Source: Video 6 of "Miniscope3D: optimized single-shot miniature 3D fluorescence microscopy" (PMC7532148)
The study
The authors build a miniature fluorescence microscope in which a thin mask of 36 microlenses of differing focal lengths replaces the tube lens. Each fluorescent point casts a pattern of spots on the camera that depends on its 3D position, and a computer calculates a 3D volume from each single 2D image.

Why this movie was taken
It is one of several recordings testing the device on live, moving samples. Freely swimming tardigrades (species not given) are stained with SYBR green, a fluorescent nucleic acid dye. Left: raw camera image in grey, in which the microlenses produce many overlapping copies of the sample. Right: the calculated 3D volume in a wire-frame box, in false colour (no key; probably dark purple dim, yellow-white bright). Recordings were made at up to 40 frames per second; the rate for this one is not stated. No clock or scale bar; the nominal imaging volume is about 900 × 700 × 390 µm, but the box size is not stated.

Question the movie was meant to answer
What can be seen of the position, shape and movement of freely swimming animals in volumes calculated from single camera images?

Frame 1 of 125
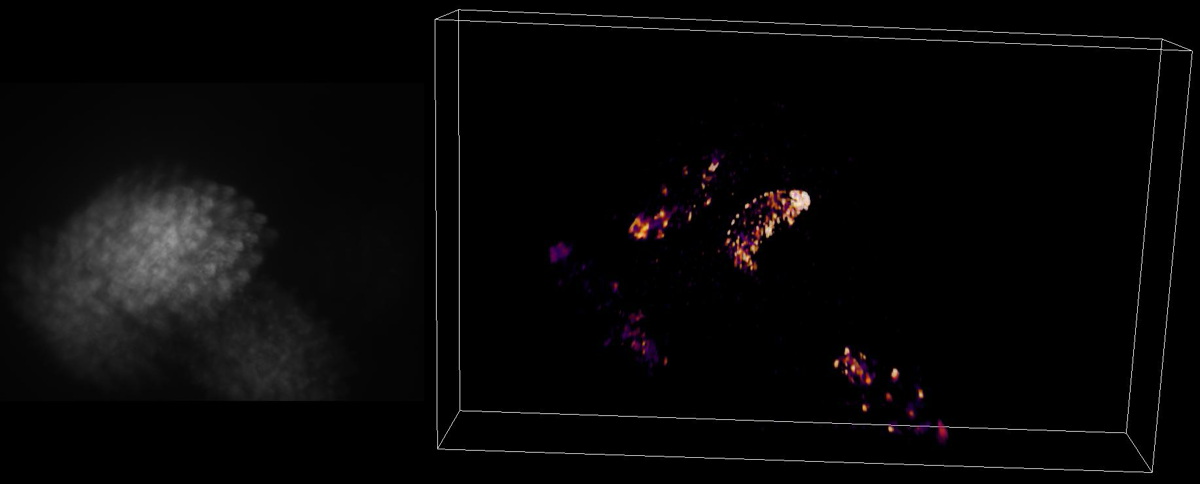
Several tardigrades probably share this water, the clearest bent into an arc. A tardigrade is built from roughly a thousand cells inside a flexible cuticle, with a brain in the head, a ventral chain of four ganglia, a gut, storage cells free in the body fluid, and four pairs of clawed legs. Pressurised fluid keeps the body firm, while thin muscles, many of single cells, pull on the cuticle to bend the trunk and move the legs. Most species walk rather than truly swim, so an animal without a foothold tends to curl, twist and paddle.

SYBR green binds nucleic acids, so the separate bright points are probably nuclei. In the arched animal, evenly spaced points along the convex edge fit epidermal nuclei under the cuticle, which would make that the back. The intensely stained end may be the head, where brain cells pack closely, but stained gut contents or uneven dye uptake could look similar. Legs cannot be resolved.

Three or so sparser, mostly dimmer clusters nearby are probably other animals, or parts of them, stained or reconstructed less completely. The recording tests whether these nuclei can reveal posture and movement in 3D. One frame gives a bent posture, but cannot show whether the animal is actively contracting.

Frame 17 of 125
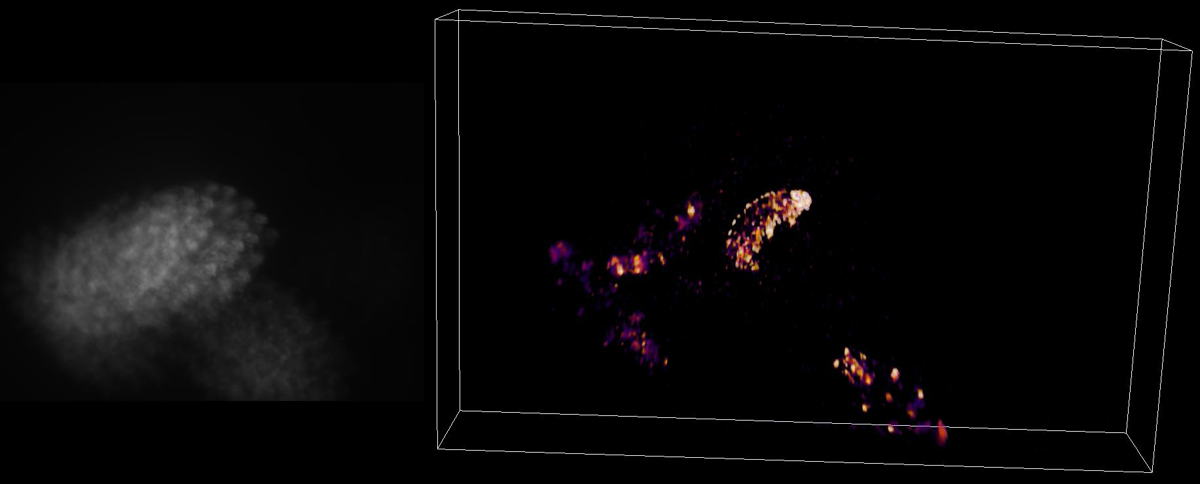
One tardigrade is actively moving: the animal beside the convex back of the arched one shifts sideways and bends. Its two stained ends travel in broadly the same direction, which supports reading them as one body. The end farther from the arched animal then turns away from the trunk line by frame 14 and swings back across it by frame 17. Its neighbours stay in place, so a current or drift of the whole sample is unlikely. Muscles shortening on one side and then another, against the pressurised body fluid, would probably produce this swing. Its changing brightness and apparent length may reflect rolling or tilting in depth, or uneven reconstruction.

The arched animal keeps its curve and its row of dorsal points, so its posture is held rather than part of a stroke. It may be resting, stuck or dead. Its strong staining could fit damaged, dye-permeable cells, but does not establish that.

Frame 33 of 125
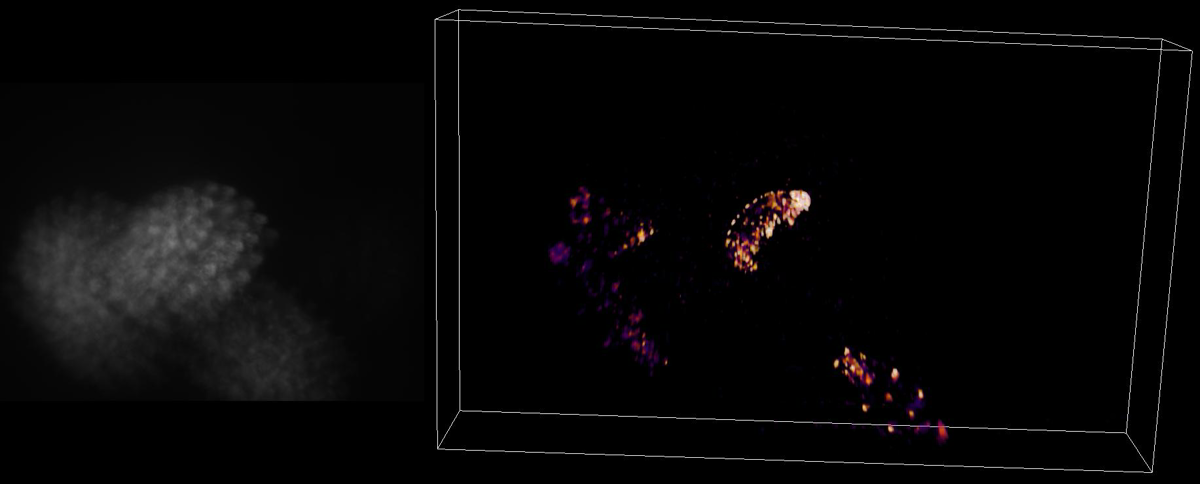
The mobile tardigrade straightens toward its arched neighbour, then pulls away and folds in two quick steps. Between frames 17 and 22 the end nearer the arched animal swings into line with the trunk, mostly by frame 19, and reaches almost to its neighbour. By frame 23 both ends shift away in one fast step. The near end jumps again, about as fast, between frames 25 and 26, and this second step brings the two ends closer; they then change only gradually through frame 33. The raw pattern splits into two lobes and loses some light as the animal withdraws, so the retreat is not just a reconstruction error.

Trunk muscles probably relax on one side as those opposite shorten, with fluid pressure carrying the bend along the body. Two quick steps with little movement between them fit separate bursts of contraction better than one slow recoil. The smaller gap probably reflects curling or tilting in depth rather than real shortening, because the dim middle of the trunk cannot be traced.

The arched animal does not move when approached, so there is no sign of a push or a response, and the two may lie at different depths. The other clusters also hold still, again arguing against flow.

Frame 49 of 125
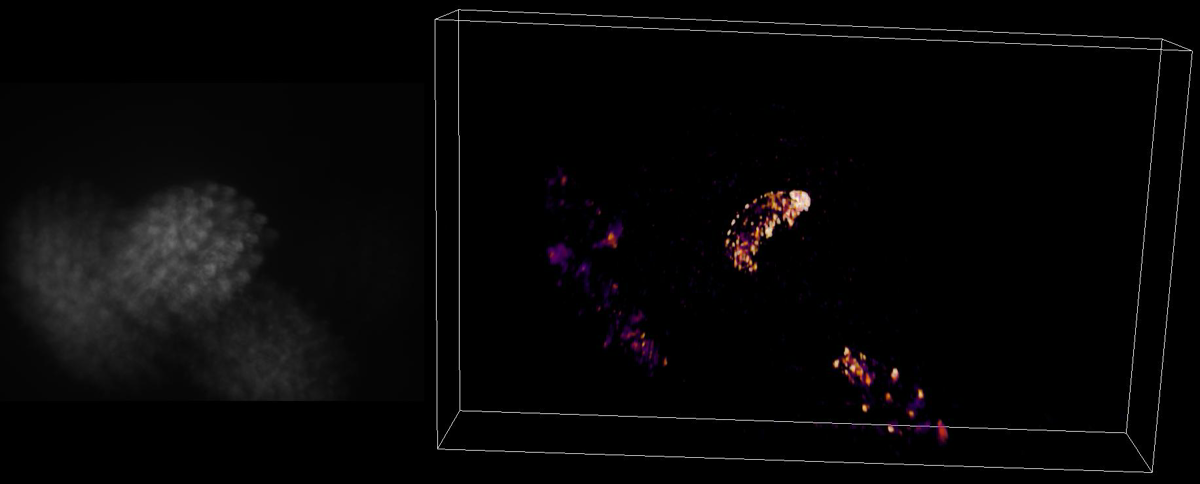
The mobile tardigrade unfolds and swings to a new angle, then draws back from the arched animal. In the fastest step, by frame 36, its near end swings away from that neighbour while its far end swings the opposite way. The ends move apart again, so the earlier closing of the gap was a reversible change of posture or tilt. By frame 38 the far end has swung outward; it fades almost completely by frame 46 and partly returns by frame 49. Meanwhile the near end gathers into a bright point, then retreats and dims. Opposite swings of the two ends suggest trunk muscles bending and turning the body without a foothold, as in paddling, with little net travel.

The fading is too reversible to be dye loss; the far end probably tilts in depth or nears the field edge, where reconstruction weakens.

The dim clusters beside it keep fixed positions, and probably belong to one elongated, still animal.

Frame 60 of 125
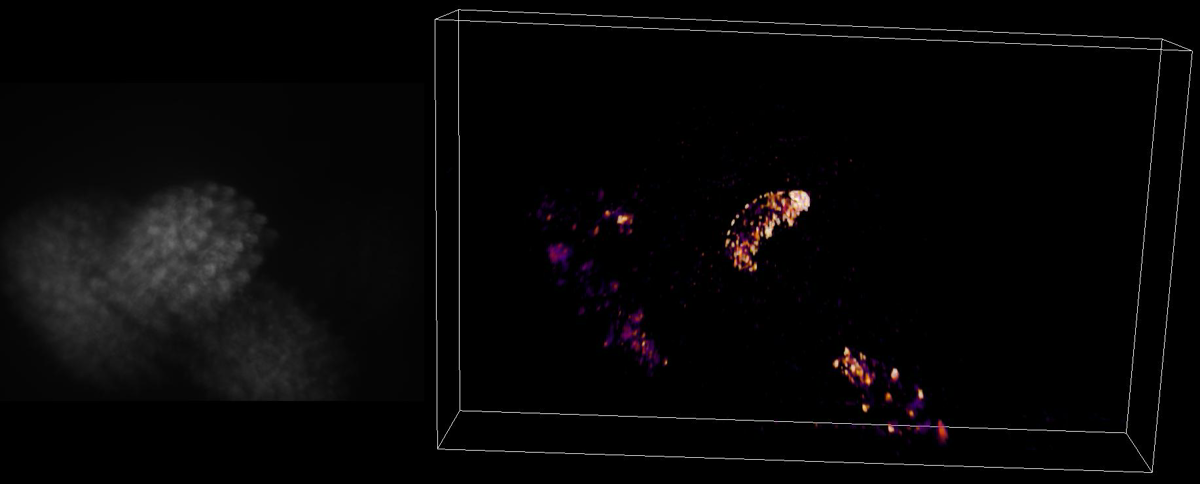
The mobile tardigrade nearly pauses, then turns. Through frame 56 its near end stays almost in place while its far end makes only a small shift. By frame 60 the near end has swung toward the arched animal and away from the dim elongated one, while the far end has moved the opposite way. The body line, oblique before, now points more directly at the arched neighbour. A few separate points, probably trunk nuclei, appear between the ends and modestly strengthen the reading of one body.

The hold followed by a quick swing fits bursts of trunk muscle activity, with body fluid pressure keeping the body firm in between. Elastic recoil of the cuticle or rolling in depth could also contribute.

The still animals flicker together in brightness by about a tenth while the raw light stays steady, so the reconstruction itself wavers a little. That is too small to explain the mobile animal's far end nearly vanishing earlier, which still fits tilt or the field edge. The other animals hold their positions, so this turn remains the mobile animal's own.

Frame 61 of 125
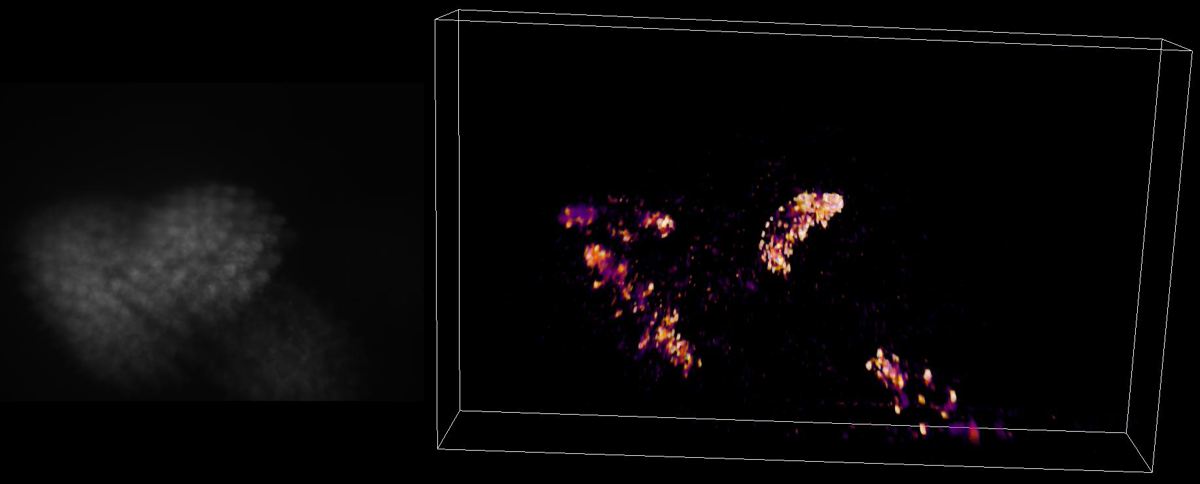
None of the tardigrades visibly changes posture here. Instead the whole group jumps together in one frame, by a little under half the span of the curled arched animal. The arched, mobile and elongated animals and the cluster beyond them shift the same way by about the same distance, keeping their spacing and angles. In the raw pattern part of the image still holds the old positions while the rest holds the new ones, so the sample or microscope was physically moved during the exposure; a cut in the recording would not do this. Muscle activity could not carry separate animals in step, and a current would probably turn or separate them.

Every animal brightens at once, so some of this is haze from the smeared exposure rather than dye uptake. The elongated animal gains far more than its neighbours, nearly fourfold, as the jump brings it further into view, which favours the field-edge explanation for some earlier fading. It now shows a nearly continuous chain of points between its formerly separate clusters, strengthening the reading of one body. The arched animal keeps its curve through the jump, so nothing yet shows whether it is alive.

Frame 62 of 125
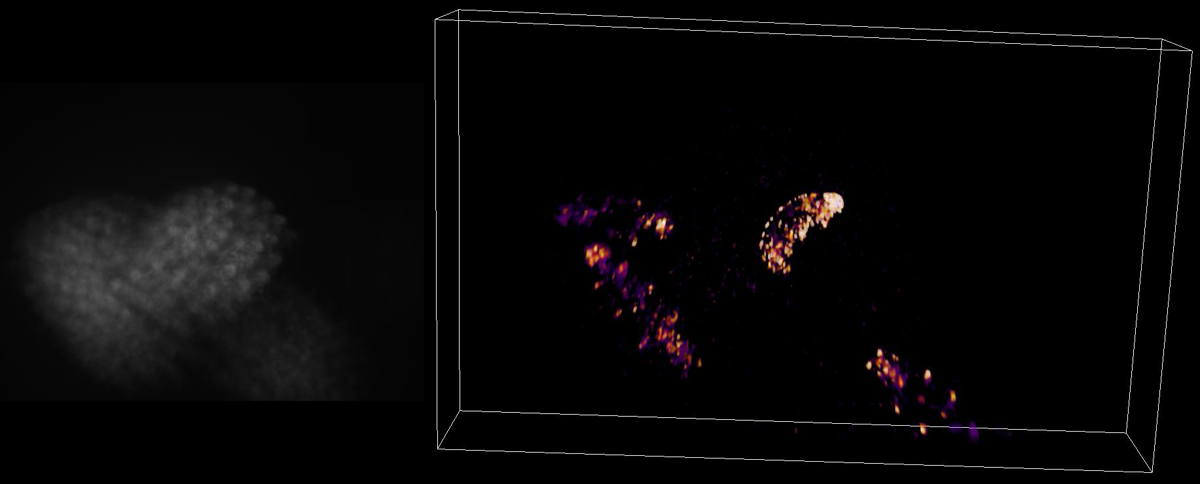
None of the tardigrades visibly changes posture or position. They stay where the joint jump left them, so the jump was a lasting step rather than a brief vibration, and no swimming stroke follows it. The mobile animal's two ends hold their places, as in its earlier pause.

The arched animal resolves more sharply now that the sample is still. Its single row of evenly spaced points again follows the convex edge, set apart by a darker band from crowded points along the concave side. This fits nuclei of the dorsal epidermis, a single cell layer in tardigrades, lying over fluid-filled body cavity or weakly stained gut. The crowded points may include ventral ganglia and leg-base cells, but their identity is a guess.

All the animals lose the haze of frame 61 together. The elongated one nevertheless stays nearly twice as bright as before the jump and its chain of nuclei remains traceable, so the improved view of its trunk is lasting.

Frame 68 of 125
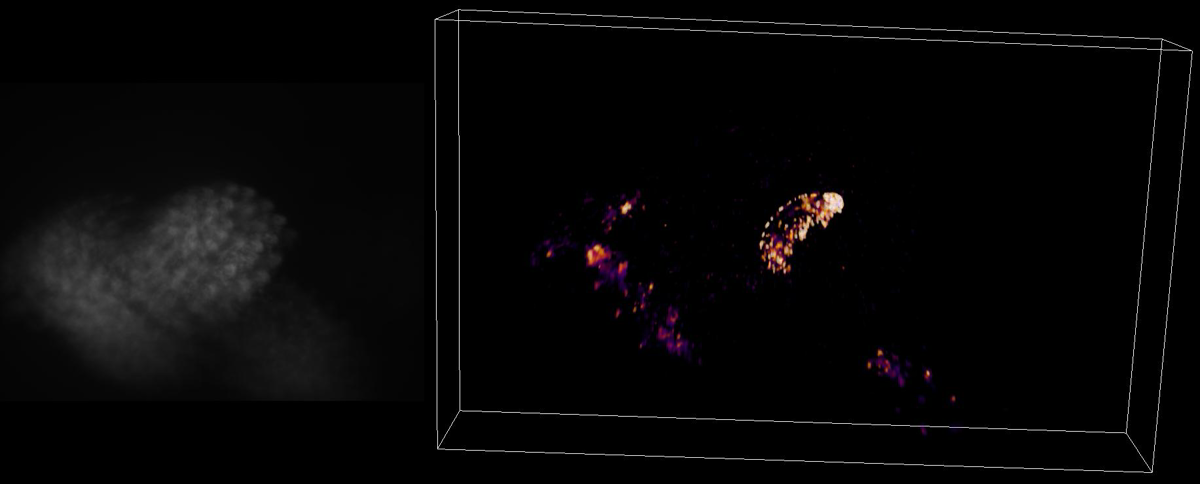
The mobile tardigrade resumes turning, rotating while its neighbours stay put. Its near end swings away from the elongated animal and draws back from the arched one, while its far end swings the other way, past the elongated animal's bright end. Most of the turn happens by frame 66, then it slows. It continues in the same sense as the turn at frame 60, so the stillness at frame 62 was a brief hold within a longer manoeuvre.

The gap between the two ends changes little, so the body turns largely as a unit rather than folding. Trunk muscles or paddling legs probably drive this, with fluid pressure keeping the trunk firm, but no leg is resolved. The dim trunk could hide a bend.

At frame 68 the elongated animal's far part and the cluster beyond it dim and blur together. The raw pattern is smeared in just that part of the image, much as another part was at frame 61, so a new joint displacement is probably starting late in this exposure. It is neither dye loss nor contraction. The arched animal still holds its curve.

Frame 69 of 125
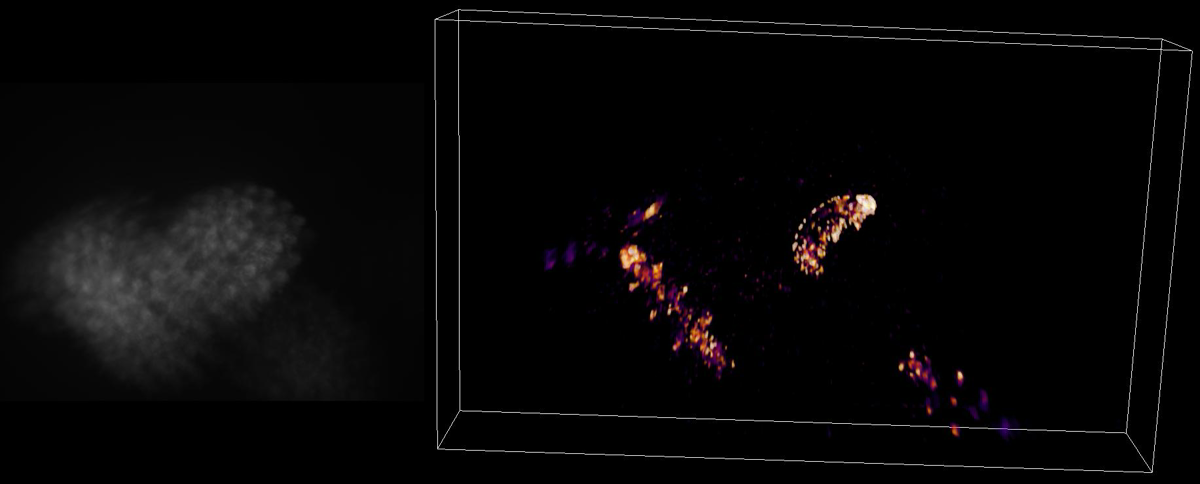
The tardigrades are carried together a second time: the arched and elongated animals and the cluster beyond them all come to rest shifted the same way by nearly the same distance, a little under half the arched animal's span, as at frame 61. The smear in the lower part of the raw pattern at frame 68 was the start of this step, so the sample or microscope was moved while recording continued. Muscle activity would not keep separate animals in step.

The mobile tardigrade shifts with them but less, and its near end is drawn out along the body line. Its neighbours are sharp in this frame, so leftover smear from the displacement is an unlikely cause; it is probably still drawing away from the arched animal by its own effort.

The elongated animal's nuclei return as a nearly continuous chain, brighter than at any time since the haze of frame 61. The arched animal does not brighten appreciably with it, as it did at frame 61, so this is better capture as the elongated animal comes further into view rather than haze. The arched animal keeps its curve and dorsal row, so being moved does not visibly provoke a response.

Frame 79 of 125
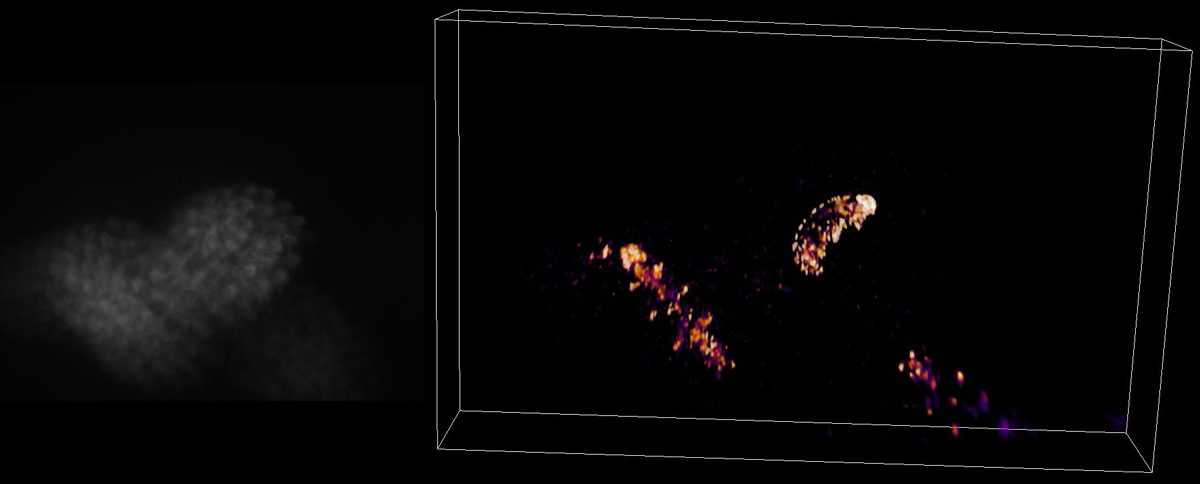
The mobile tardigrade swings its near end around the bright end of the elongated animal, away from the arched one, while its far end moves away too and then fades from the volume. The near end sweeps most through frame 74, slows, and by frame 79 lies close beside the elongated animal's bright end. The raw pattern shrinks on the same side, so a real retreat is likely. The rotation appears to continue the turn seen before the second shift, but now the body is also carried along. Trunk bending or paddling legs probably drive it; tilting in depth or approaching the field edge could hide the far end, and neither can be separated here.

The elongated animal does not bend as the mobile one comes close, but depth may separate them, so contact is unproven. Its chain of nuclei stays equally bright and clear throughout, as expected now that it lies further inside the field. The arched animal again holds its curve.

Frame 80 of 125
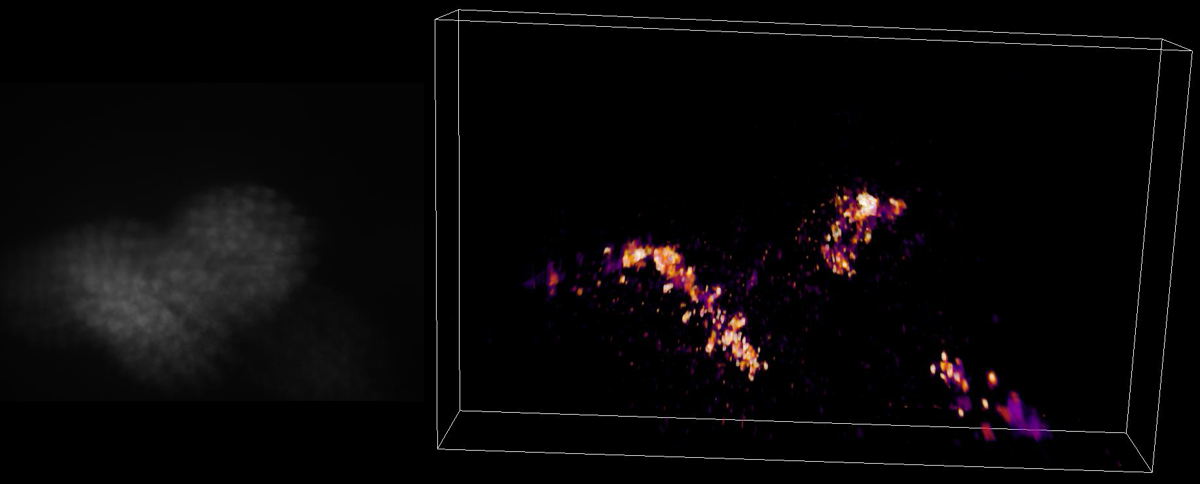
The tardigrades are displaced together a third time, with no clear stroke of their own. The arched and elongated animals and the cluster beyond them are being moved the same way, by the same distance as at frames 61 and 69. In the raw pattern the upper part still largely holds the old positions and the lower part the new ones, so the sample or microscope moved while this image was being recorded.

The arched animal's dorsal row breaks up and its bright end appears twice, about one displacement apart. This fits light from the old and new positions mixing in one image, so I would not read it as uncurling or muscle contraction.

A strong patch also lies beside the elongated animal's bright end. It sits where that bright end was one frame earlier, so it is probably mostly the same mixed light. It overlaps the place where the mobile animal's near end should be, so neither stronger staining nor contact can be read from it. A dim cluster appears on the mobile animal's outer side, where the far end was lost. It is probably that far end returning to view, which would favour the field edge over tilt as the cause of its fading, but haze could mimic it.

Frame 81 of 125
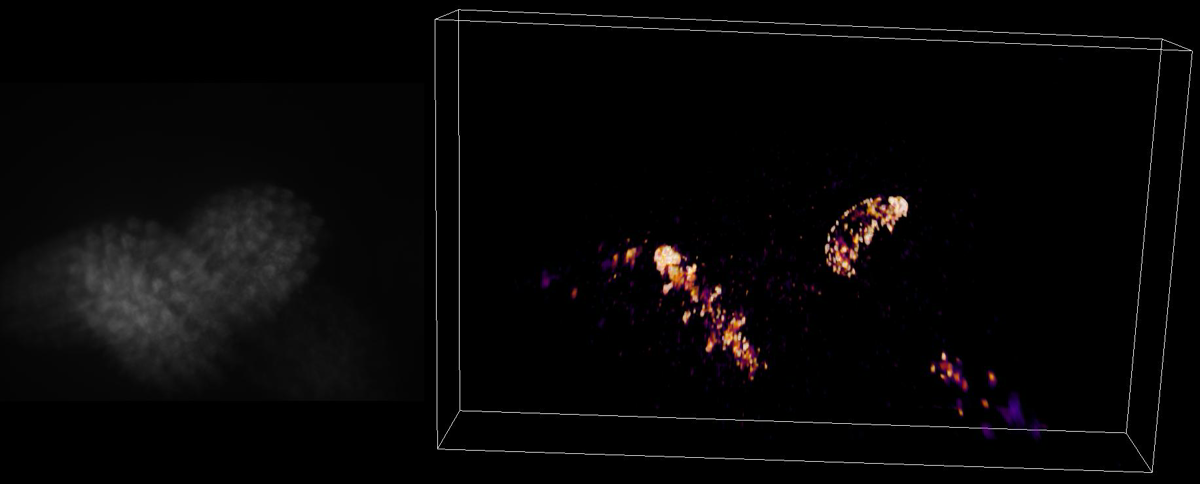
None of the tardigrades makes a clear movement of its own; the group rests where the third displacement left it. The arched animal recovers its single bright end and its evenly spaced dorsal row within one frame, faster than a body could plausibly uncurl and recurl. This confirms that the break-up at frame 80 was mixed light, and its posture never changed.

The elongated animal now shows small clusters of nuclei projecting on either side of its trunk, roughly paired in three places, with a few separate points at the tip farthest from its bright end. Some were already present at frame 80, so they are probably leg cells, seen with the animal back- or belly-up. Tardigrades carry three pairs of legs along the trunk and a fourth at the rear tip, so this layout makes the compact, bright, rounded end probably the head, though stained gut could add to its brightness.

The strong patch beside that bright end has gone, leaving only the mobile animal's small near end close by. The faint outer cluster persists, which modestly supports it being the mobile animal's far end.

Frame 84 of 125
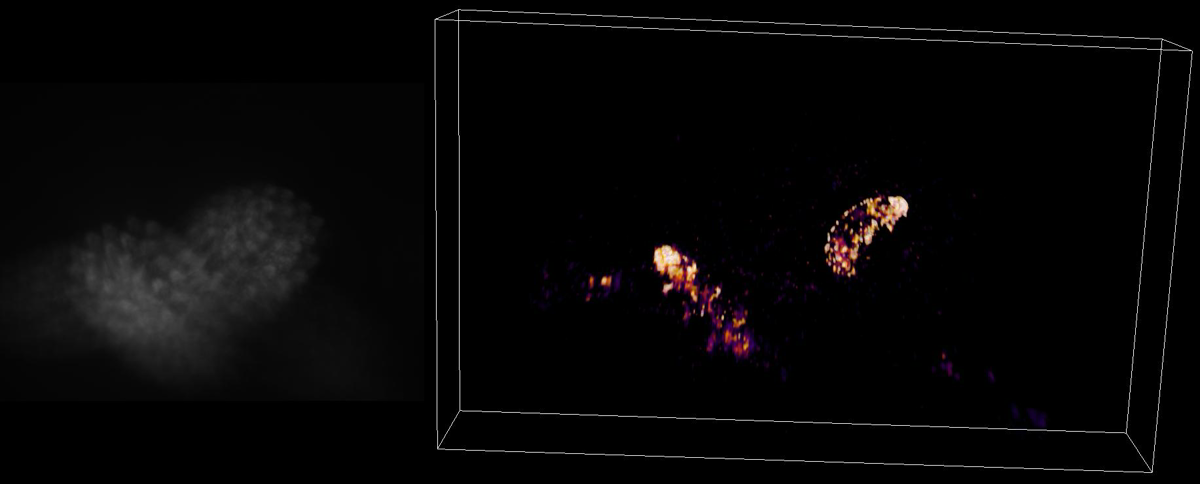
The mobile tardigrade swings its near end away from the elongated animal's bright end: it draws outward through frame 83, then sideways by frame 84. The arched animal and that bright end stay in place, so the movement is the mobile animal's own, probably trunk bending or leg paddling. It is also dim and its far end is barely traceable, so rolling in depth could contribute.

The elongated animal's paired side clusters keep the same places through frame 83, which supports real leg cells over reconstruction speckle and shows no stepping. In other work, oxygen-starved tardigrades become immobile with inflated, stretched-out bodies (PMC10507709); that could explain this posture, but so could death, since dead animals usually lie stretched too, or rest.

At frame 84 its rear trunk abruptly dims and blurs together with the separate cluster beyond, as at frame 68, while its bright end holds. The lower part of the raw pattern is smeared again, so another joint displacement is probably beginning late in this exposure. Its apparent shortening is not contraction.

